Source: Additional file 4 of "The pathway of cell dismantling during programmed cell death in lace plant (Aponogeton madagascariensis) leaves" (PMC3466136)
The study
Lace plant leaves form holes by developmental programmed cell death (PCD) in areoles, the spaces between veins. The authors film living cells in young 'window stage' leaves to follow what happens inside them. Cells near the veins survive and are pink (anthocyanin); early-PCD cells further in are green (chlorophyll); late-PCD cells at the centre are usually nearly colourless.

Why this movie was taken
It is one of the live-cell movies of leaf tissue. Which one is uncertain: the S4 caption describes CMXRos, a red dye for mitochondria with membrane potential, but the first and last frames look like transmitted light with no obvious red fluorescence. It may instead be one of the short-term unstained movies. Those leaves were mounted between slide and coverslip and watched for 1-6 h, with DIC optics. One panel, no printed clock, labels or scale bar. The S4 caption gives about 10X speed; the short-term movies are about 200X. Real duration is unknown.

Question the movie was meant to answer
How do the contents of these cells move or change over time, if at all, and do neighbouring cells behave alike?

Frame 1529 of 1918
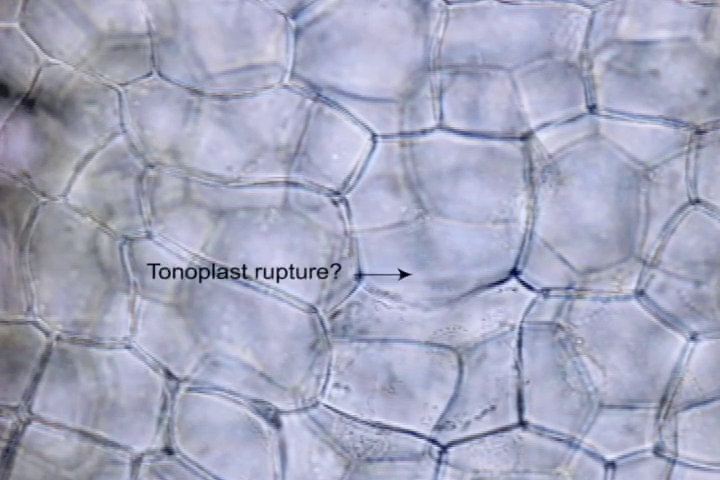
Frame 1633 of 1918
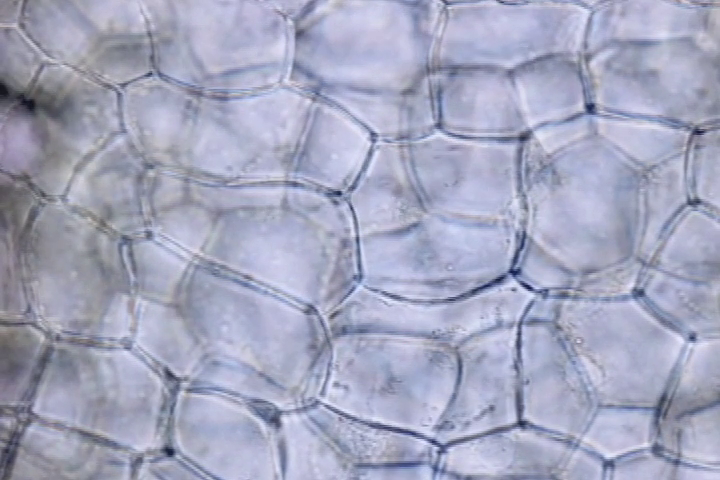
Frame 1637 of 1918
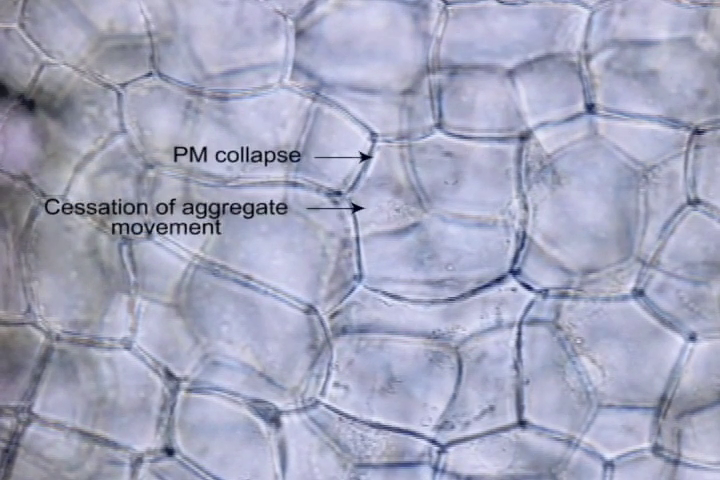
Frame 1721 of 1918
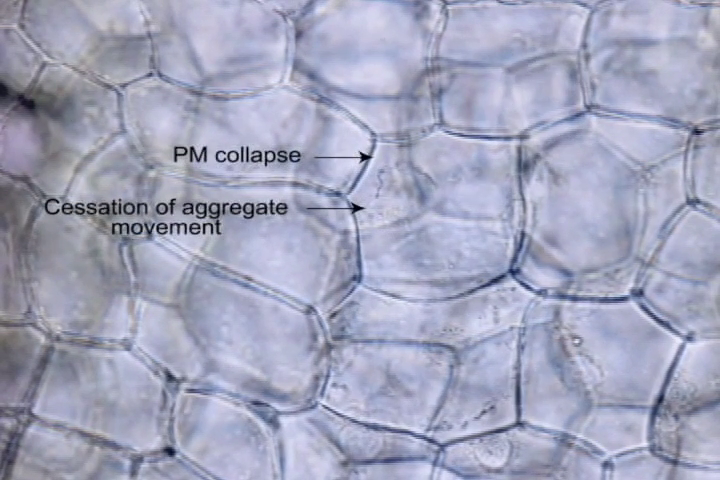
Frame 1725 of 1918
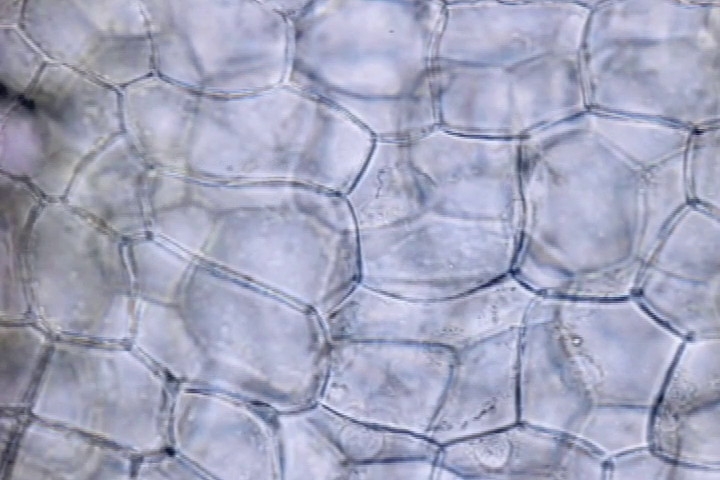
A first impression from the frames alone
Aggregate movement outlives turgor, and the aggregate is displaced most after collapse begins. Seen: the walls move inward at about 1589-1593, but the aggregate goes on stirring, crosses the deeper junction, spreads into a loose patch to the upper left and rests only at about 1645. A few specks still shift after that. Before collapse it stayed in one neighbourhood. Inference: movement needs neither turgor nor a sealed cell, which favours thermal motion or flow of leaking contents over energised transport. The late displacement may be bulk flow or dragging by the retracting membrane, followed by trapping. 'Cessation of movement' would then mark gelling or adhesion, not the moment of death.

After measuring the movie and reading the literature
Cell debris jiggles on after walls shift
In the one dying lace plant cell that could be followed, a clump of old organelles kept jiggling for about 50 movie frames after the cell outline abruptly shifted, moved sideways as folds appeared in the cell, and then stopped; the authors already report this order of events, apart from the sideways move.

What cannot be tested comes first. This movie has no membrane marker, no drug and no depth, so turgor, energy use and the force on the clump are all inferred, from one cell.

A window-stage lace plant cell holds a clump of old organelles that jiggles without rest. The reader said the jiggling outlives turgor and that the clump moves most once collapse begins.

At 1585-1597 the outline of the central cell changes abruptly, and only there. The reader saw the walls move inward. Measured across seven strips, three move in by more than 1 px, one moves out by 3 px and three hardly move. Distant walls are still. A loss of turgor is likely, but the cell reshapes rather than simply shrinks.

The clump goes on moving. Its frame-difference signal barely falls (2.9-3.6 before, 2.7 after), and it comes to rest at about 1645, when correlation between frames climbs to 0.95. It outlasts the outline change by about 50 frames, in 1 of 1 cell.

The sideways move starts later than the reader said, at about 1623, as dark folds appear. Over 12 frames it is the fastest in the record (24.5 against 22.0 px). But a run as long, 29 px, happened near frame 779 before collapse, and the end point lies within the clump's earlier range.

The best account, at about 55%, is passive debris jiggling in a confined space, then shifted and trapped as membranes retract. The flattening spread of its track fits this, and so does a clump in S5 that shifts inward after labelled rupture (by eye). Against it, no membrane was seen touching the clump, and the folds lie to its right while it moves left. Chance wandering and flow of leaking contents remain open. None of the four other movies repeats the full sequence.

The authors already report the core: rupture, then cessation, then membrane collapse, with the movement called Brownian (text; Fig. 8). The nearest other paper opened reports still aggregates in late-stage cells with intact mitochondrial potential. What is left is a timing detail.

One lead remains. Two of nine aggregates, D and C, freeze in place at about 745 and 1305, before sharp change in their surroundings. A third apparent stop, G, proved to be a clump leaving the measuring circle, and five others could not be scored. The layer of D and C is unknown, and slow wall drift near D weakens the contrast. A tonoplast marker with focus stacks would decide it.

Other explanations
(a) Ordinary excursion of the same wandering, coincident with folding: about 20%. For: the run near 779 is as long (29.3 px) and the end point is inside the old range. Against: highest 12-frame speed in the record.
(b) Bulk flow of leaking contents without membrane drag: about 15%. For: brief and directional. Against: about 30 frames pass after the outline change before it starts. Not separable from drag here.
(c) Transport along a strand: about 4%. For: directional. Against: no strand seen; the paper places actin breakdown before tonoplast rupture (Fig. 8). No drug test possible.
(d) Refocus or tissue shift faking the run: about 6%. For: global change at 1601-1605, tissue movement after 1653. Against: far-field shift about 0.2 px over the run, and the clump is seen at both ends.
(e) Separate question, whether the stop marks tonoplast rupture. For: it follows the label 'Tonoplast rupture?'. Against: it comes about 110 frames after the label appears and about 50 after the outline change. Aggregates D (about 745) and C (about 1305) freeze in place before the first clear burst of change in their surroundings (D about 1550; C after 1670). Contrary measurements: the wall left of D drifted slowly from about 830, and C has a small burst near 1590. Their layer and tonoplast state are unknown.

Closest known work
Nearest: PMC3466136 (opened): same movie, same order, Brownian reading. Left as new: only the timing of the outline change and the sideways run, in 1 cell.
PMC3118178 (opened): late-PCD (M3) mitochondrial aggregates show little or no movement while membrane potential is intact; cites Wright et al. 2009 (not opened) for Brownian motion in the vacuole. Same: aggregates stop before a later loss. Differs: compares stages across a gradient, does not time the stop in one cell. This also makes the early stops of C and D less surprising.
PMC4302576 (opened): tonoplast collapse, then PM retraction in developmental PCD; no aggregate displacement in the passages read.
PMC3590192 (title and abstract opening only): actin and mitochondria in lace plant PCD. Searches in checks gave no closer case.

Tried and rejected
Phase correlation on the deep junction jumped after 1625; not used. The running-median centroid drifted onto late folds; replaced by a smoothed frame-difference centroid. Unsmoothed displacements contained tracking jumps up to about 50 px. Threshold wall positions jumped between walls and caught text labels for cells A and C; replaced by perpendicular strips. Post-recoil calming (higher correlation at 1597-1621) not kept: wall contrast rose too and difference energy barely fell. Of 9 aggregate sites, G's fall in signal is NOT a stop: the clump moves out of the measuring circle. H merges with a bright patch. B and I are crossed by text labels, E leaves its circle, F fades during tissue-wide movement. My earlier statement that the walls shift inward was too simple, and I lowered the main explanation and the novel case.

